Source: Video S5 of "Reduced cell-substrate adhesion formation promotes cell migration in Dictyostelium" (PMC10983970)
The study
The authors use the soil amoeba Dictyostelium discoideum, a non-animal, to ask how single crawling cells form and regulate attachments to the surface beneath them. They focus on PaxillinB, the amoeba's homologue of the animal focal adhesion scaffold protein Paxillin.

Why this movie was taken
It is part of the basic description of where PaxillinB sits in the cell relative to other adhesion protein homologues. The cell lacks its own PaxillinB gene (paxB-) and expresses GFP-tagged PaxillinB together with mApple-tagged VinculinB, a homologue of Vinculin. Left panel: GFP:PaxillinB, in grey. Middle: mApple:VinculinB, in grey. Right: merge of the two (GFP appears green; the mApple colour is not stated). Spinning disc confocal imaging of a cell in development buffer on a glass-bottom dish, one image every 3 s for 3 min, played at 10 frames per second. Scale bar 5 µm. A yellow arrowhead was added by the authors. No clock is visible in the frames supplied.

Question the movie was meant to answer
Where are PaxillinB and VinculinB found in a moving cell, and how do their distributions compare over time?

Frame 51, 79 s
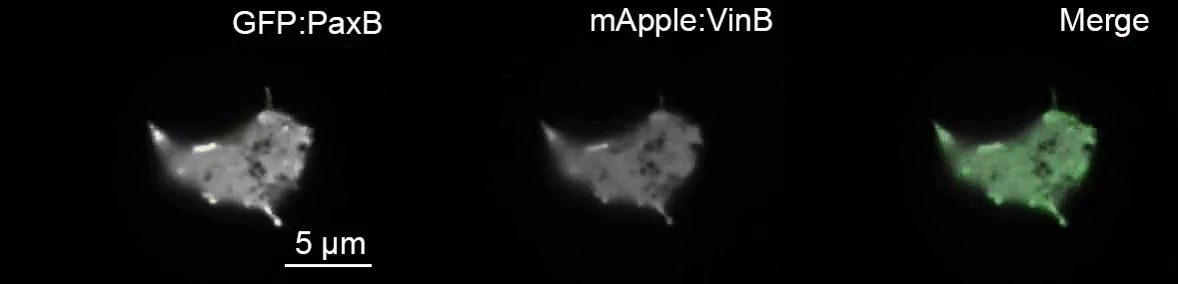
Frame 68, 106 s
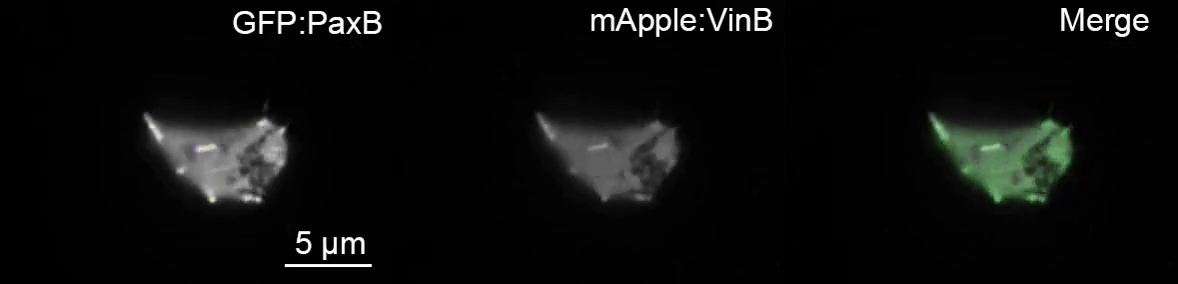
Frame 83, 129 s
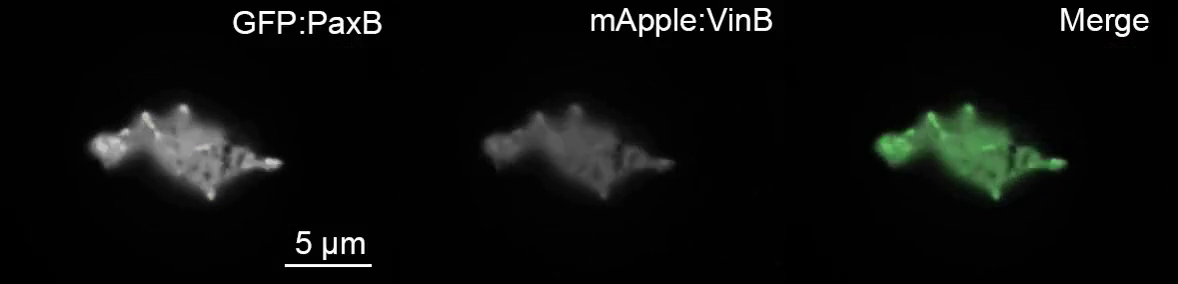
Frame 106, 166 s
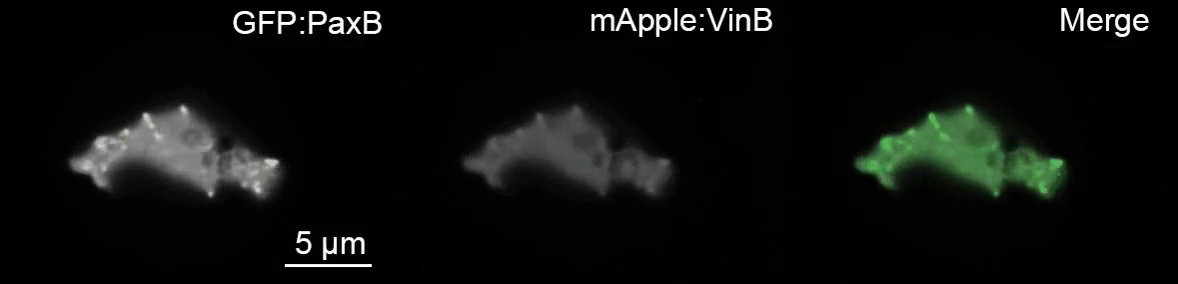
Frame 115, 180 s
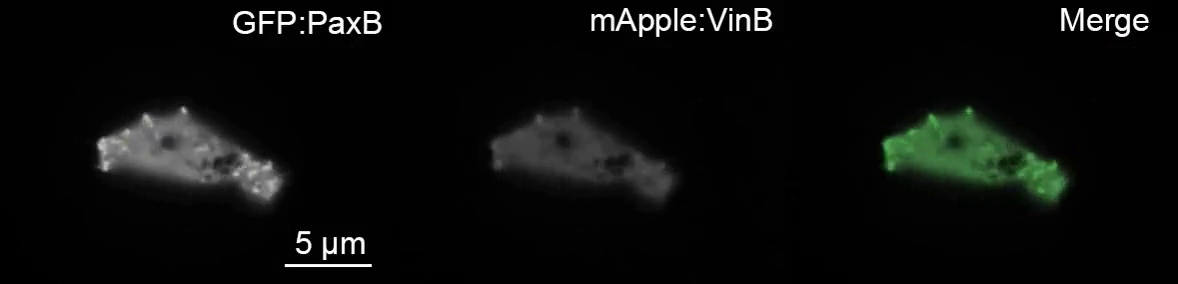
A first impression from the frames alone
VinculinB leaves the body-side part of a contact before PaxillinB, giving a single streak two compositions. Seen: at 79-106 s both streaks are enriched in both proteins. By 129 s VinculinB is near cytosolic level along the oldest streak and at the inner end of the front streak, while PaxillinB still marks both. The outer end of the same front streak keeps both proteins at the same time, so uniform bleaching cannot by itself produce the difference. The PaxillinB-only inner end then dims in place by 180 s, and the oldest streak disappears at a fixed site. Inference: VinculinB may leave first where the contact carries less load, making PaxillinB-only a late state before disassembly. Caveat: the mApple channel loses over half its cytosolic signal, so weak enrichment at a small, dim end could fall below detection.

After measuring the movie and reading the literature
Vinculin fades first in two amoeba footholds
In one crawling amoeba, two of two long footholds lost most of a tagged vinculin-like protein while the paxillin-like protein stayed about 30-40 seconds longer, and one kept both proteins at its outer end, but only 2 of 15 other footholds that began rich in vinculin did the same.

What is missing comes first. Load, mechanism and a tag swap cannot be tested on these files, and a test of whether VinculinB generally leaves before a foothold is lost came out against it.

What is seen is narrower and real. In one crawling Dictyostelium cell, two of two long footholds lose most of their VinculinB before PaxillinB. The clock needed correcting: 115 frames hold 59 images because the movie is frozen under the arrows. The reader's '129 s' is 120 s.

Both streaks start with VinB/PaxB contrast of 0.7-0.9. By 127-141 s it is 0.21 and 0.32 on the two halves of the old streak and 0.13 at the inner end of the front streak. VinB falls 2.2 to 8 fold while PaxB falls about 20%. Only the front inner end reaches zero VinB with PaxB still present; PaxB leaves there at about 156 s, some 30-40 s later. The front outer end keeps a ratio of 0.5-0.7 after 112 s. Against deep cytosol, the two ends have similar PaxB excess (0.46, 0.41) but VinB of 0.25 and 0.06. That metric puts the old right half's decline somewhat later.

Cytosolic mApple loses about 20% during the change, and dimmed, re-encoded PaxB remains measurable. Late VinB values lie at the noise floor, so 'near cytosolic' is the limit. A late change affecting bound mApple-VinB throughout the cell is not excluded.

The wider inference does poorly. Elsewhere, V/P before loss equals earlier V/P (0.31, 0.34). Two of 15 initially VinB-rich tracks turn VinB-poor. The ratio drifts down in 21 of 27 tracks, including 10 of 12 that never end. The old streak's left half fades first, and a corner contact loses VinB, so neither a body-side nor an edge rule holds. The upper tip contact looks VinB-poor early by one metric and not by another.

The source paper counts PaxB+/VinB- contacts and says bleaching prevented lifetime measurement; its figure of apparently this cell stops at 72 s. The nearest paper, the same group's follow-up, shows VinB-positive contacts last longer. I found no contact changing class in it. Mammalian reports give the opposite polarity and, under drug, the opposite order (abstract only).

Verdict: a local change in two contacts of one overexpressing cell; a new detail of a known difference in composition, not a general sequence.

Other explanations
1. A tag or cell-wide late change in bound mApple-VinB (selective bleaching of a slow pool, dark state, physiology), 15%. For: young contacts after 105 s have V/P 0.36 against 0.49 and 0.64 earlier, and surviving tracks decline too. Against: the front outer end keeps VinB.
2. Uniform bleaching or a detection floor, 8%. For: cytosolic mApple halves; late values touch the null; the authors report low signal and bleaching. Against: cytosol normalisation, about 20% loss during the change, and the outer end at the same times.
3. Two neighbouring contacts rather than two states of one streak, 8%. For: late PaxB is beaded along the front streak. Against: the inner end was VinB-rich at 66-75 s and changed in place.
4. Focus, thickening, channel lag or compression, 4%. For: the file is compressed, and CRF 36 removed up to about a third of the inner contrast. Against: PaxB changes little in the same pixels; registration within about 1 px; re-encoding test.

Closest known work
Nearest: PMC12505270 (Biol Open 2025, same lab, opened), same paxB-/GFP:PaxB;mApple:VinB cells. PaxB+/VinB- adhesions are shorter-lived and disassemble faster than PaxB+/VinB+ ones; PaxB turnover is unchanged; a model has disassembly factors competing with VinB. Left as new: VinB falling over time within a contact, and unevenly along one, in 2 streaks.
PMC10983970 (source, opened): both classes exist, as counts.
PMC7841166 (opened): in mammalian focal adhesions paxillin protrudes at the edge-facing head and vinculin at the tail. Same: composition differs along the contact. Differs: opposite polarity to the front streak; no loss over time in the passages read.
PMC6639384 (opened): paxillin and vinculin are evenly spread in adhesions, with stable fractions mostly proximal; it cites zyxin/VASP leaving before paxillin/vinculin. Differs: no paxillin/vinculin split.
PMC3767655 (abstract only): under a Rho kinase inhibitor paxillin (about 16 min) leaves before vinculin (25-28 min), the opposite order, mammalian cells.

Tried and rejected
- General VinB-first step before loss: tested, not supported (0.31 against 0.34; 2 of 10 ended and 0 of 5 surviving VinB-rich tracks).
- 'Body-side end goes first' as a rule: holds in the front streak only (1 of 2).
- Cell edge or corner protects VinB: not supported (lower corner and upper tip contacts).
- Compression erasing VinB: tested by re-encoding, rejected.
- Pooled spot ratio over time: no clear late collapse, 0.45-0.81 with a VinB search that biases it up.
- Movie 4 as a colour-swapped control: different protein, one dot, TalinB rebounds.
- Not run: tag swap, myosin inhibition, TIRF; not possible with these files.

